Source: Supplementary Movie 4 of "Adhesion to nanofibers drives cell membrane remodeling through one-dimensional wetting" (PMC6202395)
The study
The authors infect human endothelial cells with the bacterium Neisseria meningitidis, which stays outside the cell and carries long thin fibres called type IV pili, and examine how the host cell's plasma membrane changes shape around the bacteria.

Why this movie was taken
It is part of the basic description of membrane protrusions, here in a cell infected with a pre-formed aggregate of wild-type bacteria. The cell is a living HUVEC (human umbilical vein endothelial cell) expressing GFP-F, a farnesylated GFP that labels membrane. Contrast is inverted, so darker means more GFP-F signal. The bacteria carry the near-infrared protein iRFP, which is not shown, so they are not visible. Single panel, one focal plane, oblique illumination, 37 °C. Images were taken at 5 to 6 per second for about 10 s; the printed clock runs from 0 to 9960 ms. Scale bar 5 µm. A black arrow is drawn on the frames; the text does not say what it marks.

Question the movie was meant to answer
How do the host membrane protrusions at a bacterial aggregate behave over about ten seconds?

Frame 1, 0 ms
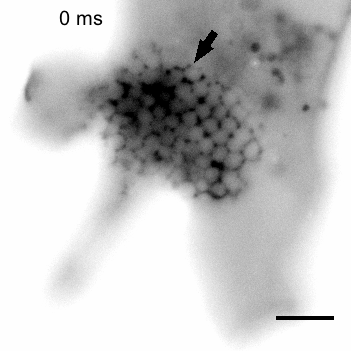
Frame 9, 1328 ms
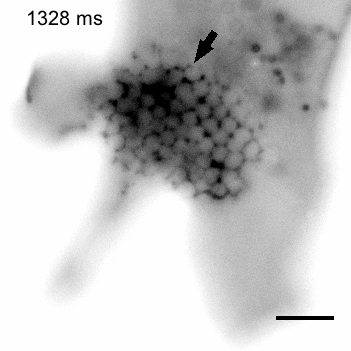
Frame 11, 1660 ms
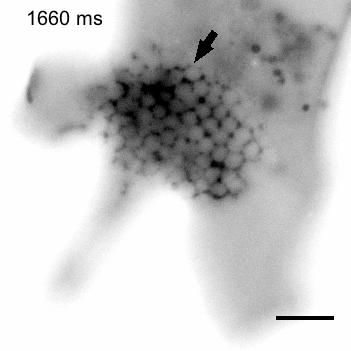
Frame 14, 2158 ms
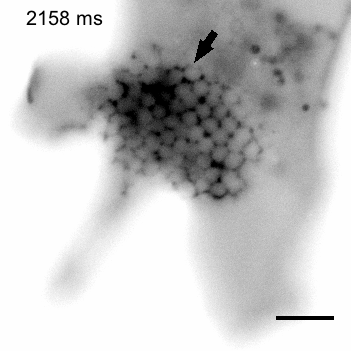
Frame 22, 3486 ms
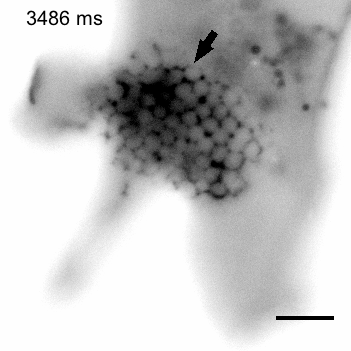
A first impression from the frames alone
The membrane-filled aggregate behaves like a solid over ten seconds, with mobility confined to its margin. Seen: interior compartments keep the same neighbours for the whole movie, while spots and strands at the edge fade, swing or change shape. Established knowledge: type IV pilus aggregates of meningococci can behave like fluids as pili pull and release. Inference: host membrane interdigitated between bacteria may itself act as a mortar that blocks neighbour exchange, so the host response could turn a fluid colony into a solid one. Dense packing or weak pilus retraction in this colony are alternatives.

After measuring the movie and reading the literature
Bacterial clump looks frozen for ten seconds
In the one clump filmed, bacteria and host membrane keep their neighbours for ten seconds, as the authors already report, but they creep slowly at the rim and inside alike, and the clip is too short to tell a solid from a thick liquid.

The claim that host membrane makes the colony solid could not be tested: no free aggregate, no membrane-free region, no before-and-after and no pilT aggregate is available. What follows concerns one aggregate.

The aggregate is a honeycomb of pale compartments about 1.4 µm apart, bacteria according to the iRFP image of the same cell, separated by host membrane. The first reader saw that it holds its shape for ten seconds. It does. All 58 compartments and 72 membrane spots stayed matched through 61 frames, and 126 of 127 neighbour pairs remained, with distances changing by about 0.05 µm. The tracker recovers an imposed two-pixel shift, and drift is negligible.

That movement is confined to the margin is only partly right. Membrane spots shift more at the rim (0.079 µm) than in the core (0.027 µm). Compartments do not: net displacement is unrelated to depth (p 0.73), and relative motion of neighbours over eight seconds is the same at rim and interior (0.0080 µm2). Only half-second jitter is greater at the rim. Contrast fell below half in 3 of 37 outer and 3 of 35 inner spots, the inner ones mostly small shifts.

'Solid' is not established. Relative motion in the interior keeps rising without a plateau, to about forty times the noise floor. Read as diffusion it gives about 2e-4 µm2/s, so a bacterium would need of order a thousand seconds or more to move one body width. A thick liquid and a solid would look alike in ten seconds; a slow cell-driven deformation could also give this rise.

Indirect evidence leans away from mortar. In Movie 5, two of two pale voids with a few changing spots are about as still as aggregate compartments, though those bacteria are held on the cell. Free gonococcal colonies, without host membrane, already have a nearly immobile core; against that reading, I found no depth gradient in body motion. The membrane pattern around few wild-type bacteria falls to 0.68 correlation in about eight seconds, against 0.93 inside the aggregate and 0.96 with the retraction mutant, one field each. This matches the authors' statements.

The source paper reports the finding in text, movie legend and Supplementary Fig. 1d,e, made from this very movie, and suggests maturation of contacts. It also proposes that the pilus-membrane complex gives mechanical coherence, and a 2009 paper showed that host protrusions strengthen colonies against flow. What remains new is a few numbers and an untested idea. I score it low.

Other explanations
1. Host membrane as mortar that turns a fluid colony solid: about 10%. For: host protrusions raise microcolony cohesion under shear (PMC2642725) and the source model says the pilus-membrane complex gives mechanical coherence. Against: 2 of 2 Movie 5 voids are as still with few protrusions; interior MSRD does not plateau. The decisive control is missing.
2. Maturation of pilus-membrane contacts (the authors' suggestion): about 20%. For: protrusions persist in the aggregate and not round few bacteria (0.929 against 0.684). Against: time of contact was not varied.
3. Weak pilus retraction in this colony: about 5%. For: pilT dots are equally stable (0.959). Against: strain is wild type; retraction not measured.
4. Artefact: saturation or blur hides motion in the dark upper-left core only; tracker recovers imposed shifts elsewhere. The correlation comparison between movies is affected by different noise (short-lag values 0.988, 0.941, 0.976) and by drawn ellipses near the analysed area, so only its direction is used.

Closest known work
Nearest: PMC6202395 (source; opened, keyword passages and figures above): same observation from the same movie; what is left is only the numbers (pair retention, creep) and the untested mortar idea.
PMC6224386 (opened): free gonococcal microcolonies with motile envelope and nearly immobile core, pili alone suffice in simulation. Same core-versus-surface contrast; other species, no host membrane, bacteria tracked directly.
PMC8132470 (opened): simulation of the same gradient.
PMC2642725 (opened): host protrusions raise meningococcal microcolony cohesion; suspended aggregates at least ten times weaker. Same mortar idea as resistance to shear; no bacterial mobility.
PMC7909687 (opened): cites retraction-driven material properties of aggregates (Bonazzi 2018, Welker 2018). Those originals not opened; PMC6400827 unavailable.

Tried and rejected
First automatic mask was a box including background, with noisy peak tracking; replaced by a hand-drawn outline and template tracking. East-west asymmetry of motion: p 0.10, not kept. Depth gradient in net body motion: absent. Interior contrast losses (3 of 35 spots): mostly small shifts in crops, not claimed as disappearances. Searches for open data on free meningococcal aggregate diffusion found none.

